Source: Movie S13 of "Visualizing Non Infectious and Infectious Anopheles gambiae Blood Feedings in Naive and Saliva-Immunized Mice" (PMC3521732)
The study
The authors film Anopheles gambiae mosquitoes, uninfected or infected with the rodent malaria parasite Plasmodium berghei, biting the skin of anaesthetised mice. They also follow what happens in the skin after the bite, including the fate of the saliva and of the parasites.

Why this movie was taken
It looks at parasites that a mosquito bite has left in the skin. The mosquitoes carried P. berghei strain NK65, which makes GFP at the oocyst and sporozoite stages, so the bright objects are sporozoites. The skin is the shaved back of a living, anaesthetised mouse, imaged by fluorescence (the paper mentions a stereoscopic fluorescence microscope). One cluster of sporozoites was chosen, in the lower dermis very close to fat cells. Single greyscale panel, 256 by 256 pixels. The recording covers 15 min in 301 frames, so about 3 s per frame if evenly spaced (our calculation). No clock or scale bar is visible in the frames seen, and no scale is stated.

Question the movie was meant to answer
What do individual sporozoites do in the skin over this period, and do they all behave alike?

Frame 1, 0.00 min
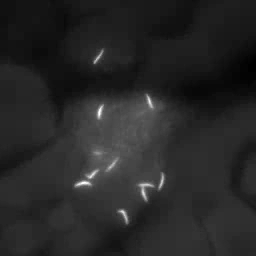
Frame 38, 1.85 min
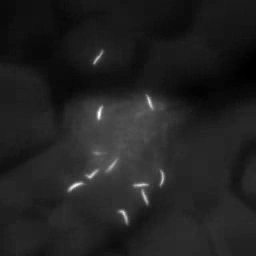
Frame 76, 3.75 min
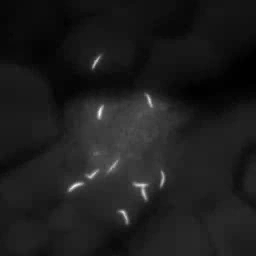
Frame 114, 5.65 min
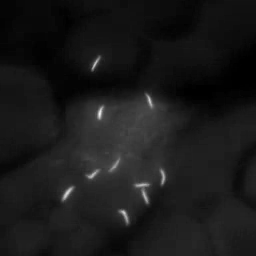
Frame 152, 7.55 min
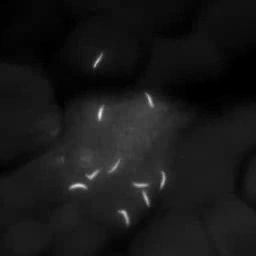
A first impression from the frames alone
The edge crescent's pendulum track rotates with time: nearly the same place is revisited with a different heading and apparent curvature. Seen: near one place on its range the cell tilts slightly one way or lies flat and arched (0.00 min), lies flat and symmetrically arched (7.55-7.70 min), then looks almost straight and tilted the opposite way (12.00-12.40 min). The kinked neighbour shifts only by small drift. A rigid crescent confined to one fixed arc should have one heading at each position, so this weakens the notes' statement that the cell retraces a single curved track. Inference: the cell may pivot about an adhesion, roll around its long axis between strokes, or gradually find a new gap in the matrix. Slow reorientation beneath fast back-and-forth strokes could be how a trapped sporozoite samples new directions.

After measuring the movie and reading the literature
A shuttling malaria parasite changes its path twice
One malaria parasite left in mouse skin shuttled back and forth for 15 minutes along a curved path, and twice it moved, in a step and not by slow turning, to a different path through almost the same spot.

Malaria sporozoites must glide through skin to reach a blood vessel. Most of this bite-deposited cluster barely moves, but a bright crescent at its edge shuttles to and fro, with about 19 turning points in 15 minutes. The first reader suggested that its track rotates with time. I fitted position, heading and curvature in all 301 frames, with two non-moving neighbours as drift reference.

The observation holds for this one cell. On a single fixed arc, each position would have one heading. Instead the data form three branches. At the same place heading differs by 18 degrees between branches 1 and 2 and by 38 between 1 and 3, while repeat visits within a branch agree within 2-3 degrees. The choice of drift reference does not matter, and the neighbours keep their headings. The right-hand shuttling cell covers 50 degrees yet fits one curve to 1.1 degrees, against 12.9 for the crescent, so the method recognises a single track. Clear path change was found in 1 of 4 mobile cells.

The interpretation is only partly right. The two main changes, near 6.2 min and after 10.5 min, are steps. Branches 1 and 2 show almost no trend, although branch 3 creeps by 2 degrees per minute. Between and through the changes the cell slides along itself: sideways displacement is 3% of lengthwise, and its projected path curves as its body does (r=0.90).

How it changes path is not established. A first tip map suggested that it switches one end at a time. Direct tip detection contradicts this for the first change, where both tips moved by similar amounts in opposite directions (2.5 and 2.2 pixels), and supports it for the second (0.4 and 4.8 pixels). Nor does backing out explain it well: the single deep right-tip withdrawal was followed by a change, but only 1 of 5 left-tip withdrawals was. I infer that the cell finds another gap in the matrix, rolls about its long axis, or both. Rolling and bending could not be separated, and depth was not recorded. Rotation about the middle remains possible for the first change.

The source paper describes no shuttling or heading change; it says a few sporozoites clearly glide, and its Figs 5, 12 and 13 are stills. Pendulum and patch gliding are known on glass. The nearest paper opened, PMC3116815, shows that structure shapes skin paths. What remains new is two stepwise path changes in one shuttling cell in skin: a modest, specific case of known behaviour that fast 3D imaging with a matrix signal could test.

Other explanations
1. ROLL or corkscrew gliding in 3D without channels, about 0.25 alone. For: projected curvature runs 0.01-0.10 per px; helical paths in gels are known. Against: repeated retracing inside each branch. Undecided: axial SD falls from 3.94 to 3.79 px as curvature rises (about 4%); my simulation gives about 5% for unbending and little for roll, which if anything favours bending, but the simulated crescent was shorter and its curvature values uneven.
2. TURNING ABOUT THE MIDDLE or an adhesion, about 0.1. For: in change 1 the two tips shift in opposite directions by similar amounts, the net result a rotation would give. Against: the cell slides through the change with little sideways displacement, and change 2 is one-ended.
3. SLOW ROTATION of one track as the main account, about 0.05. For: -2 deg/min in branch 3. Against: almost no trend in branches 1 and 2.
4. GLOBAL DRIFT, TISSUE TILT OR IMAGE ARTEFACT, below 0.03 for the heading result. Tip offsets do depend on drift: with no correction the left-tip offset in change 1 falls to 0.9 px. Matrix movement local to this cell, about 0.05, cannot be excluded.

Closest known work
NEAREST: PMC3116815 (opened in part), P. berghei sporozoites in mouse ear and tail skin, moving linearly, in circles or meandering, with paths shaped by structure. Same: parasite, skin, changing paths. Differs: population statistics; no midline fit of a shuttling cell in the passages read.
- PMC3406075 (opened): pendulum-like movement, a third of a circle and back, in TRAP cleavage mutants in vitro.
- PMC12583564 (opened): patch gliding and waving on glass.
- PMC12606807 (opened): review; pendulum movement in 2D, corkscrew paths in 3D.
- PMC4594146 (opened): skin motility grows more constrained and circular.
- PMC10205706 (opened): slow mode near vessels with turning angles near 0 and pi.
- PMC8033522 (opened): helical paths in gels.
- PMC5438254 (opened): adhesion steps including flipping onto a side.
- PMC4116596: not available.
LEFT AS NEW: the stepwise change of path between strokes in one shuttling cell in skin, n=1 cell, 2 changes.

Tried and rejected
- One end at a time: came out against in change 1 (both tips move), for in change 2. Claim withdrawn as a rule.
- Fixed crossing and shared limbs: the tip map of a check assumed a fixed half-length; direct tips show the left limbs of branches 1 and 2 differ by about 2 px, so the simple four-limb picture is dropped.
- Withdrawal triggers the change: 1 of 5 left-tip episodes; rejected as sufficient.
- Branch 3 as a clean track: it creeps -2 deg/min and its right tip scatters 1.6 px.
- Roll against unbending: undecided.
- Drift: heading result robust, tip offsets partly dependent.
- Generality: 1 clear case of 4 mobile cells. The T-bar fit is uncertain where it touches its foot; the top cell is far from the drift references.
- Cannot be run: 3D imaging, matrix label, second sporozoite movie.

